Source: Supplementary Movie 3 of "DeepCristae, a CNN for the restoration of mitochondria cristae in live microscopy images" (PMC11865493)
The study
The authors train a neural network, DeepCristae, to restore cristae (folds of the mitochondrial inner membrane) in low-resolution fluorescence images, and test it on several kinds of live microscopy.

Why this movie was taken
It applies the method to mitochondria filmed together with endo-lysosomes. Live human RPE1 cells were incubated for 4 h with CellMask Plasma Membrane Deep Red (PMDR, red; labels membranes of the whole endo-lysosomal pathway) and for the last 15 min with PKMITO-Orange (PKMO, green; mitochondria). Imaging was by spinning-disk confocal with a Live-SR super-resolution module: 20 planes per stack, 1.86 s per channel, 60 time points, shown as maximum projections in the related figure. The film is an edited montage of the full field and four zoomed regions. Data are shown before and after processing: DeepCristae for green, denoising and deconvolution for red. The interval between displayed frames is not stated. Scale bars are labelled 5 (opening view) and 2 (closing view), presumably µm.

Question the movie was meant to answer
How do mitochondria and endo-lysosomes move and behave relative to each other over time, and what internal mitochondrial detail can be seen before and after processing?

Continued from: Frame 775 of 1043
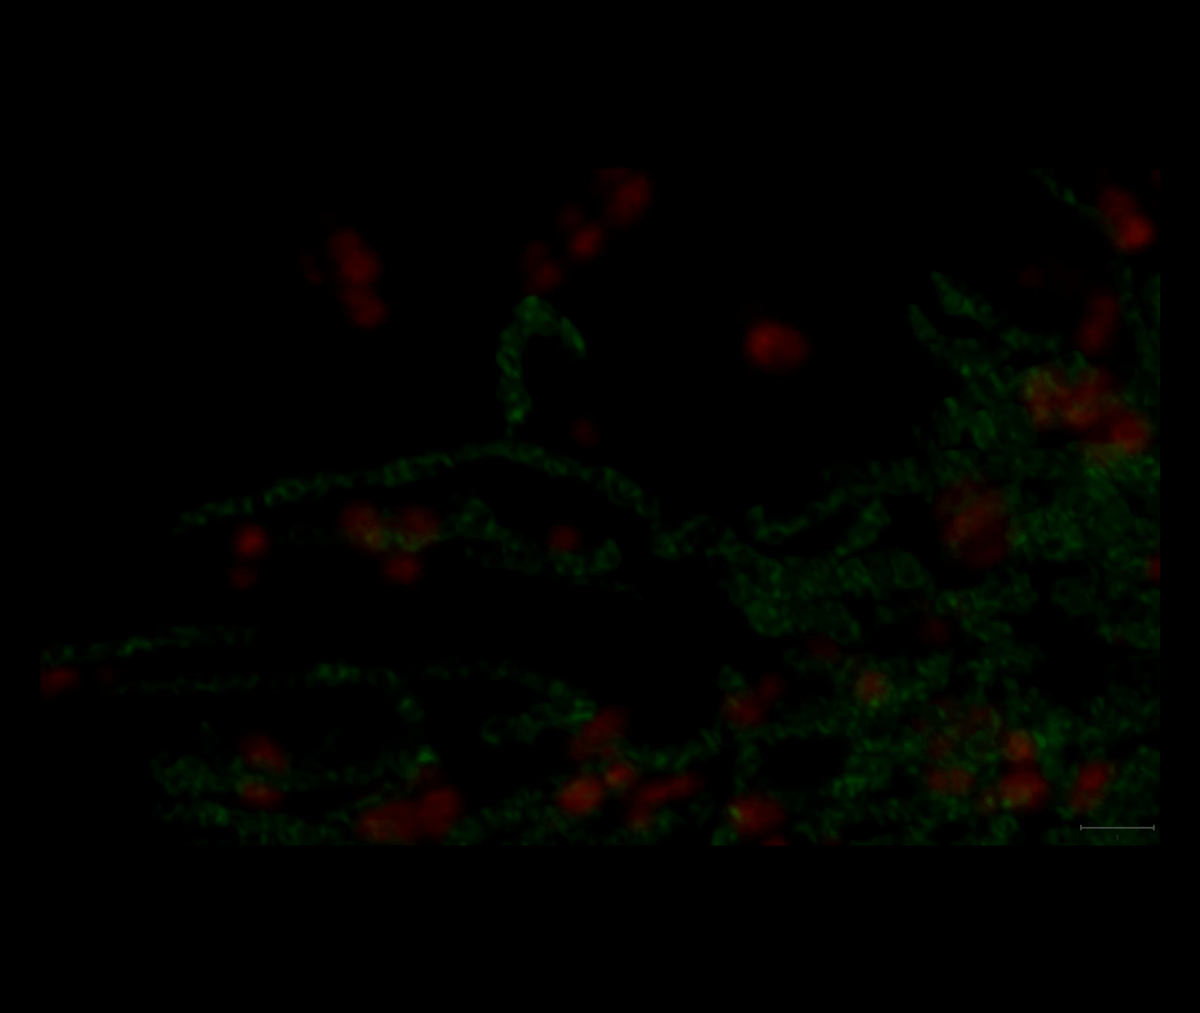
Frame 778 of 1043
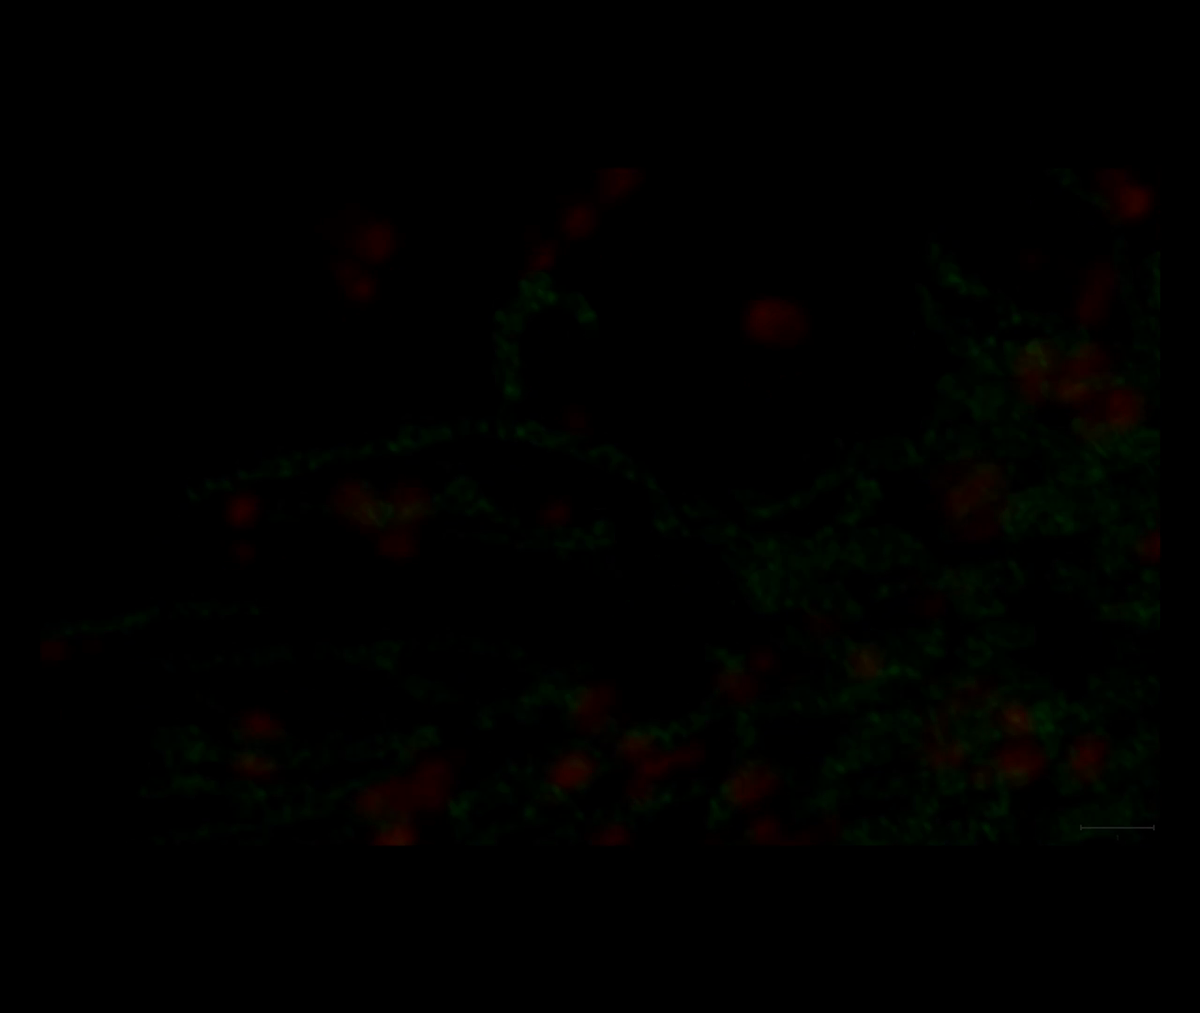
The organelles make only small adjustments here. Mitochondria and endo-lysosomes shift together by a few tenths of a micrometre (bar as 1 µm), so most of the displacement is drift or reframing rather than transport. PKMO and PMDR also sink together as the fade-out continues, which is not depolarisation.

With that shared shift removed, the hooked side tubule still meets the arch's crest only by a faint PKMO thread, as it has on and off before. In this dim signal a narrow gap cannot be told from a thin connection, so the moment neither confirms a branch made by fusion nor shows a separation.

The chain of endo-lysosomes beyond the hook stays close to its bend, perhaps on a shared microtubule. The large endo-lysosome that left the bent mitochondrion's tip remains more than a micrometre from it, so that contact has not re-formed. The swollen PMDR compartment also persists, without settling whether it is one vesicle or two.

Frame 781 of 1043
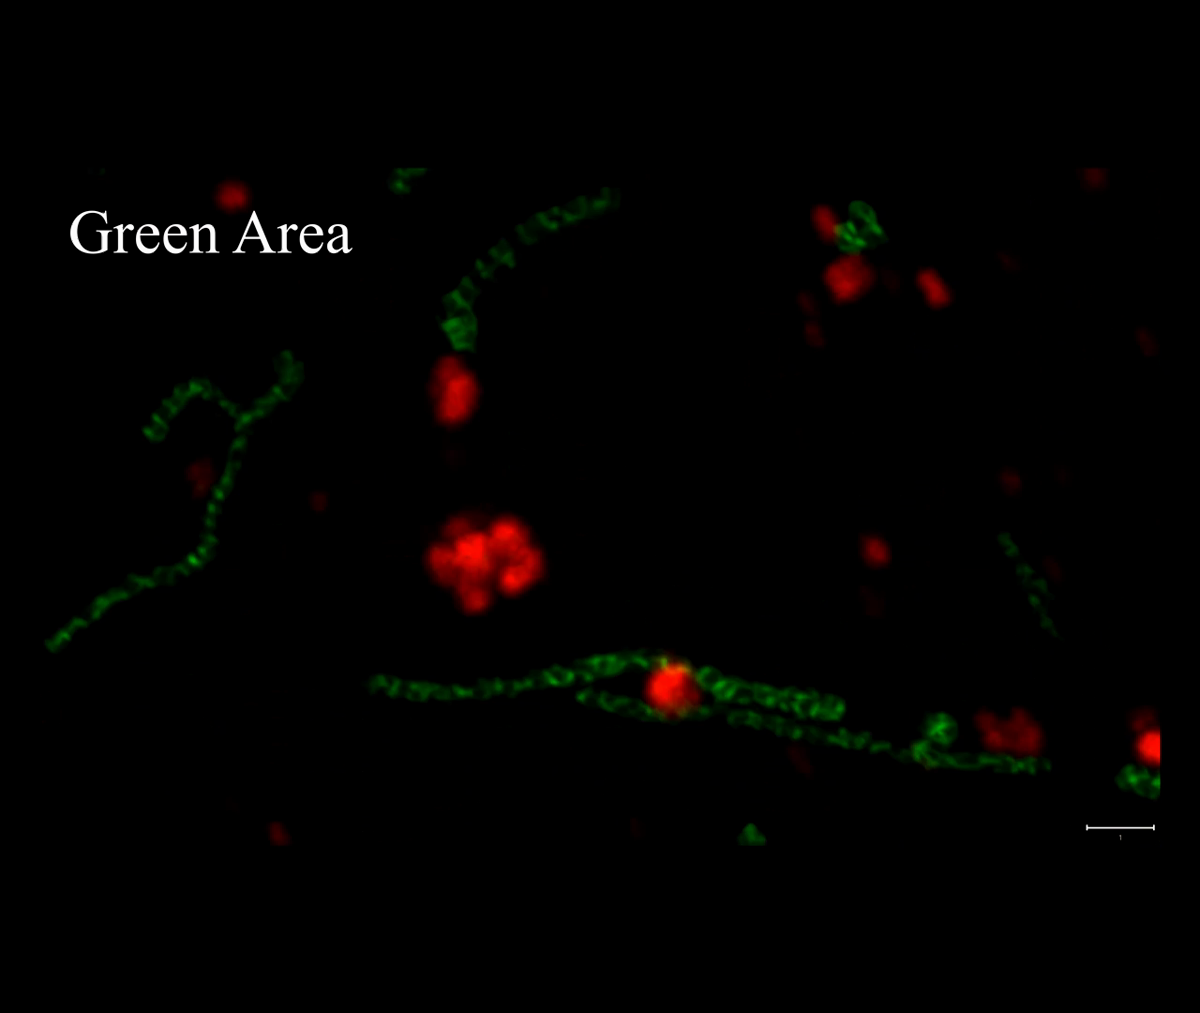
The organelles have not rearranged: the film cuts to another region, so whether the arch's parted ends rejoin remains unknown. Here mitochondria are sparse and well separated, as expected in thin peripheral cytoplasm, so each organelle's inner membrane reads more clearly. Several tubules show PKMO-bright cross-bars roughly 0.2–0.25 µm apart (bar as 1 µm), again probably cristae or groups of them. One thin mitochondrion forms a Y with continuous signal through its junction, suggesting a true branch, though crossing tubules remain possible.

A 0.7–0.8 µm endo-lysosome sits between two long mitochondria and overlaps both. It may bridge them, or lie above or below; the upper tubule could run behind it or end there, so this is a place to watch for fission or fusion. Another endo-lysosome nearly touches a mitochondrion's widened tip. A lobed PMDR mass about 1.7 µm across, clear of mitochondria, is probably clustered endo-lysosomes. One frame cannot show whether any of these associations last.

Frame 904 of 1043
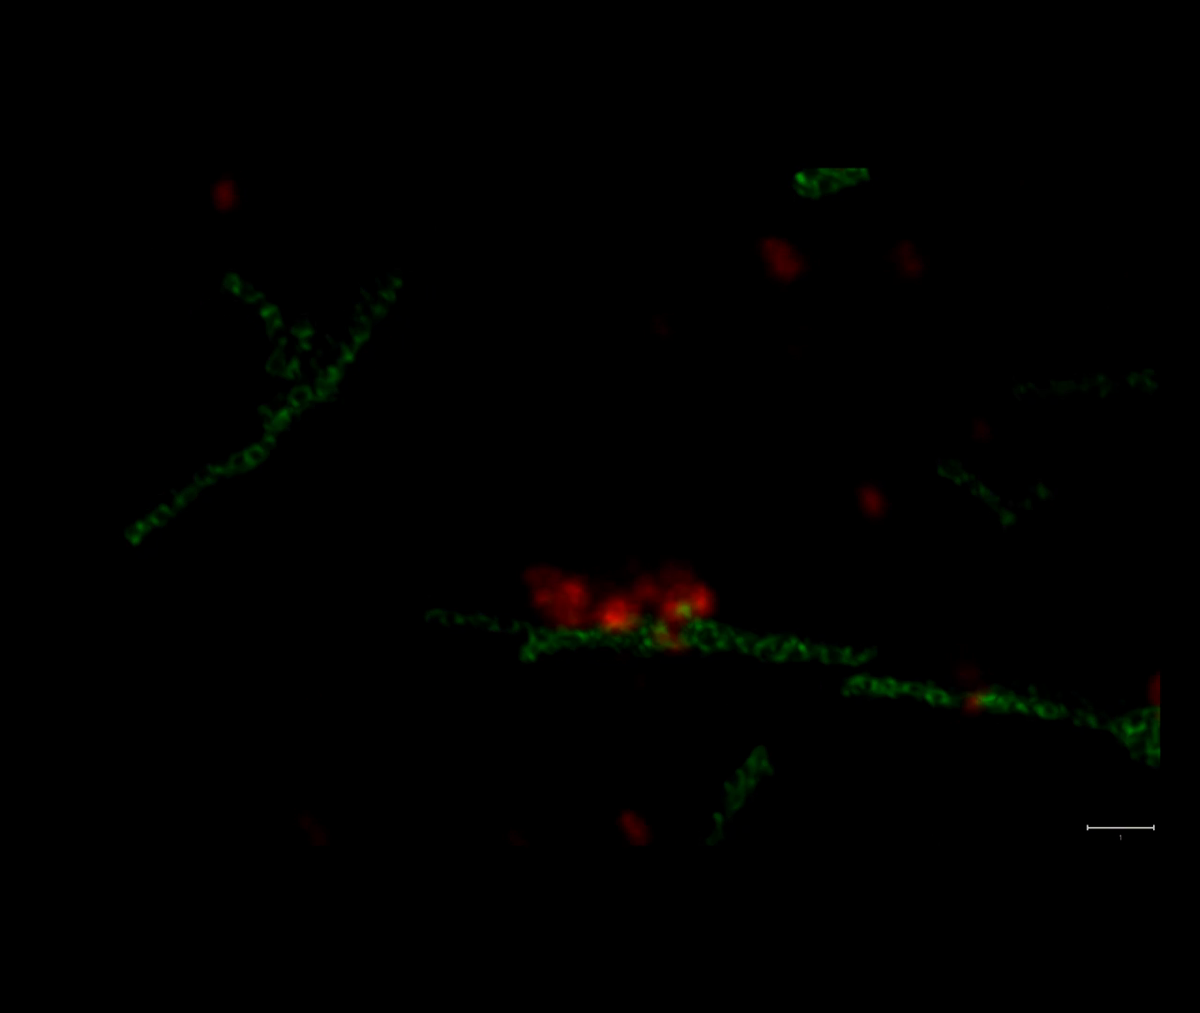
The endo-lysosomes behave as a loose collective that rearranges, opens and then redistributes. Their cluster, which the film marks as clustering, stays clear of mitochondria while its members shuffle, loosens into separate lobes, and then seems to shift quickly by 2–3 µm to line up along the paired mitochondria. One member apparently leaves the opposite way, so the group does not travel as a single unit. Motor transport would explain the jumps, though individual members cannot be traced across them.

The endo-lysosome between the two long mitochondria comes to lie on the outer side of the upper one, so my possible bridge did not last. The upper mitochondrion draws its free end back by roughly 1.6 µm, buckles around that compartment, then flattens. The lower tubule's outer portion slides along the shared axis, away from the cluster, by nearly 2 µm and reaches a neighbouring mitochondrion. It leaves an inner segment behind, but a gap was already hinted at, so fresh fission is uncertain.

The mitochondrion once beside an endo-lysosome loses that neighbour, approaches the Y and finally aligns with its junction: possible fusion, or overlap. The final dimming is another fade-out.

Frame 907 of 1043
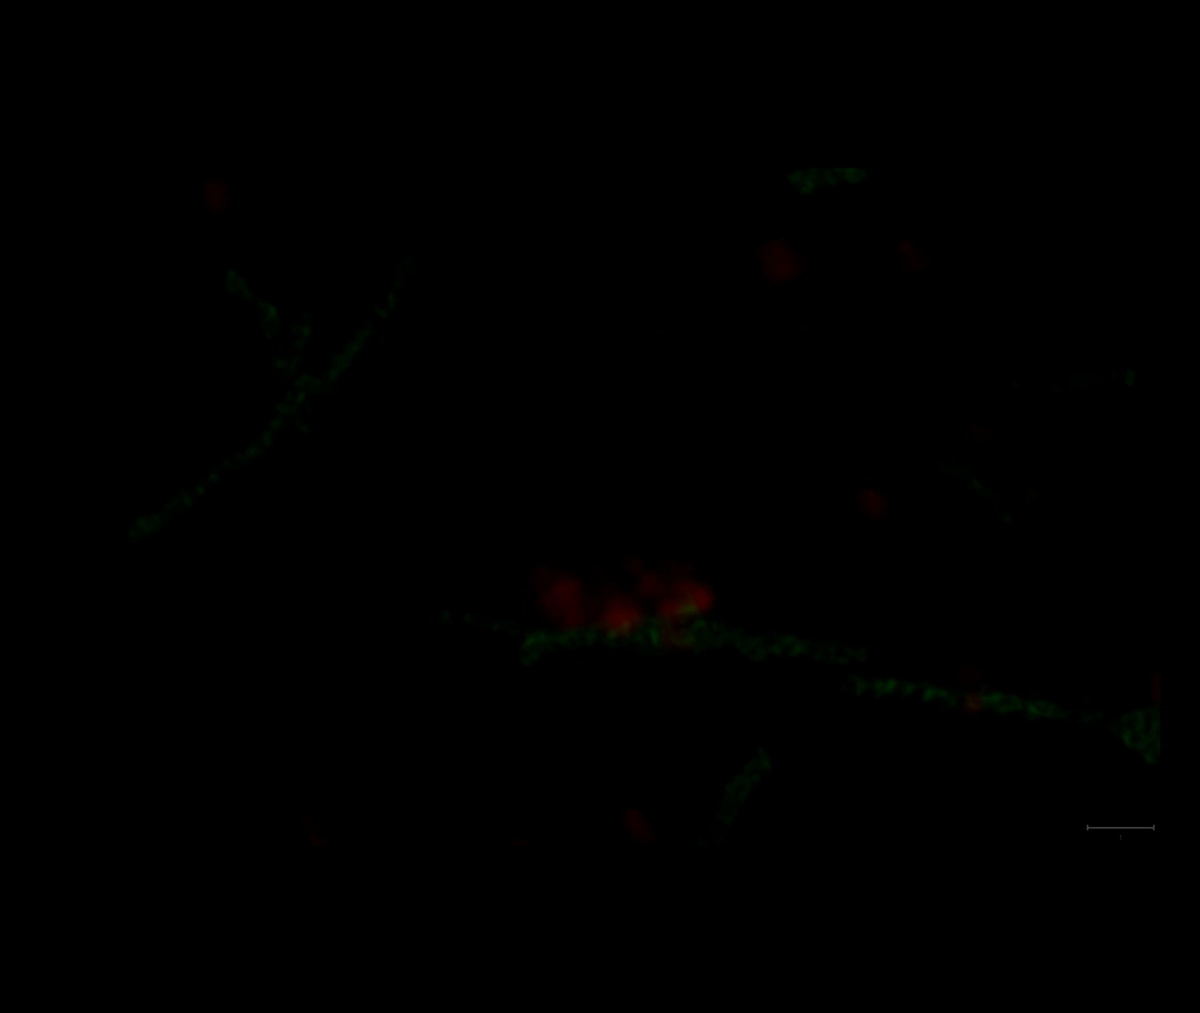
Neither organelle system visibly relocates here. PKMO, PMDR and the scale bar sink together, so the fade-out continues and reports neither depolarisation nor lysosomal change.

The endo-lysosomes that had lined up along the paired mitochondria keep their order and position, and one still overlaps the tubule where PMDR crosses its width. This shows they have not immediately moved on, but so short an interval cannot separate docking from a pause on a shared microtubule. A small PKMO patch persists among them, about 0.5 µm off the tubule's axis (bar as 1 µm). It could be a mitochondrial bulge, a separate fragment or material inside an endo-lysosome.

Further out, two mitochondria still lie side by side at their ends with a dark gap between them, so they look close but unfused. The Y also persists, though its side arm looks patchy at the junction, which leaves branch or overlap open. PKMO's finest beads differ slightly, too faintly in this dim signal to count as cristae remodelling.

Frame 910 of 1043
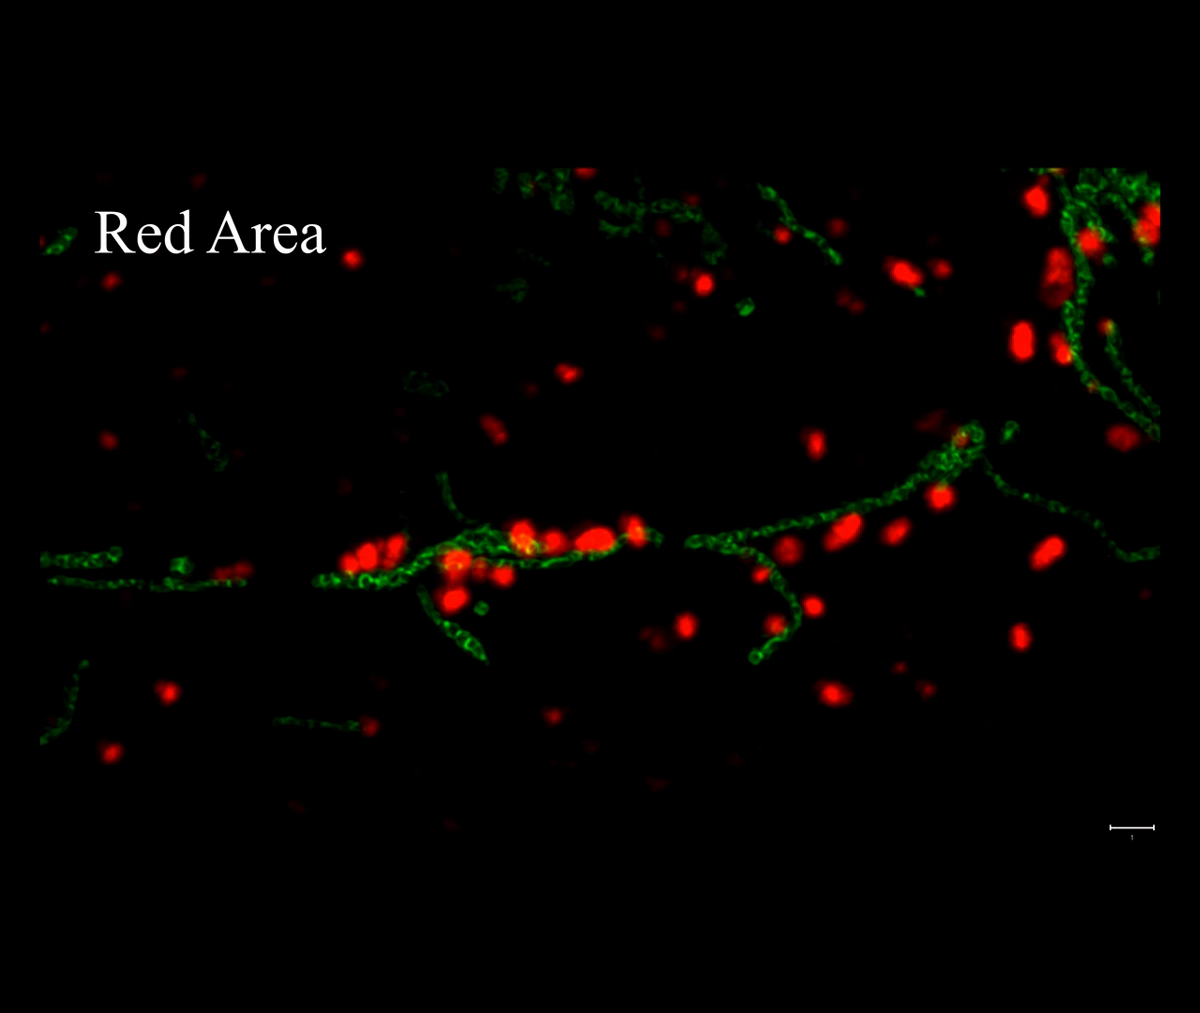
The film cuts to another region here, so the fate of the lined-up endo-lysosomes and the Y-shaped mitochondrion stays unknown. In this region several mitochondria lie nearly end to end along one axis, and endo-lysosomes crowd beside the central ones while others are scattered singly. A shared microtubule bundle would explain this, though microtubules are unlabelled and one moment shows no transport.

PKMO outlines many tubules as chains of small rings, probably inner boundary membrane with cristae closing off matrix spaces, though restoration may exaggerate the regularity. A separate PKMO ring about 0.3 µm across, near the central endo-lysosomes, could be a small fragment or a tubule seen end-on.

Two mitochondrial ends face each other across about 0.5 µm (bar as 1 µm), with an endo-lysosome overlapping one just behind its tip. This could precede fusion, follow fission or be chance. A hooked tubule meets the other near its end, as branch or crossing, with endo-lysosomes along its curve.

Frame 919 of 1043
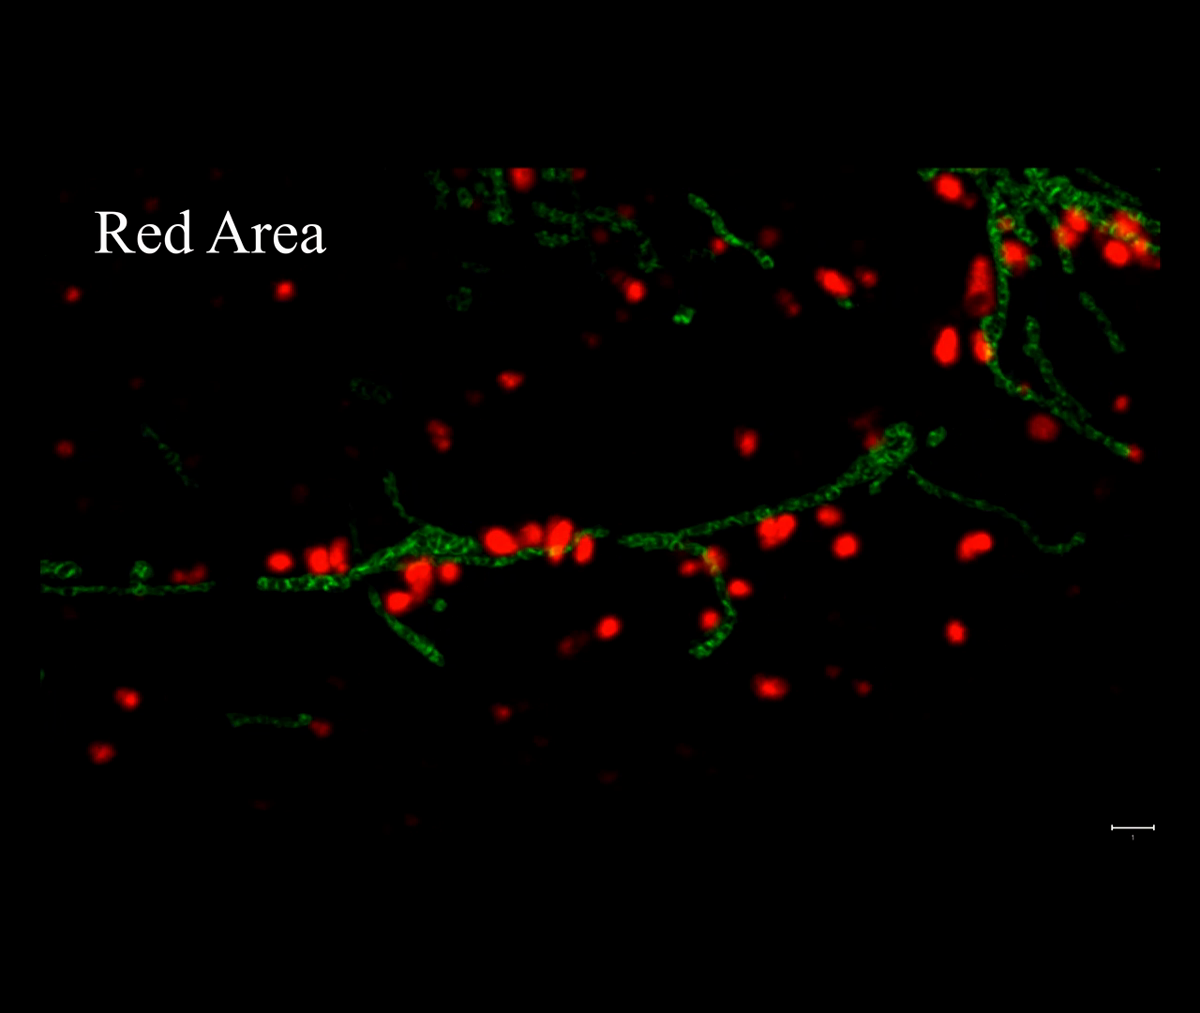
The mitochondrial backbone holds while endo-lysosomes shuttle around it, which shows the two systems are only loosely coupled here. Once the shared drift and slight zoom-out are discounted, an endo-lysosome under the knobbed mitochondrial end jumps about 1 µm away to join a neighbour, and the pair then spreads apart. Another, first overlapping the tip of a tubule near the dense mass, appears to leave in steps, ending nearly 3 µm away. Such bursts and pauses fit motor transport, although identity between steps is inferred. Along the central mitochondria the endo-lysosomes only reshuffle, perhaps sharing a track, and one now overlaps the hooked tubule near its base.

The two facing mitochondrial ends draw closer, their gap roughly halving from about 0.5 to 0.25 µm, mostly because the hooked mitochondrion's end advances. An endo-lysosome stays just behind the opposite tip. This favours approach, possibly before fusion, over recoil from a recent division, but the ends remain separate.

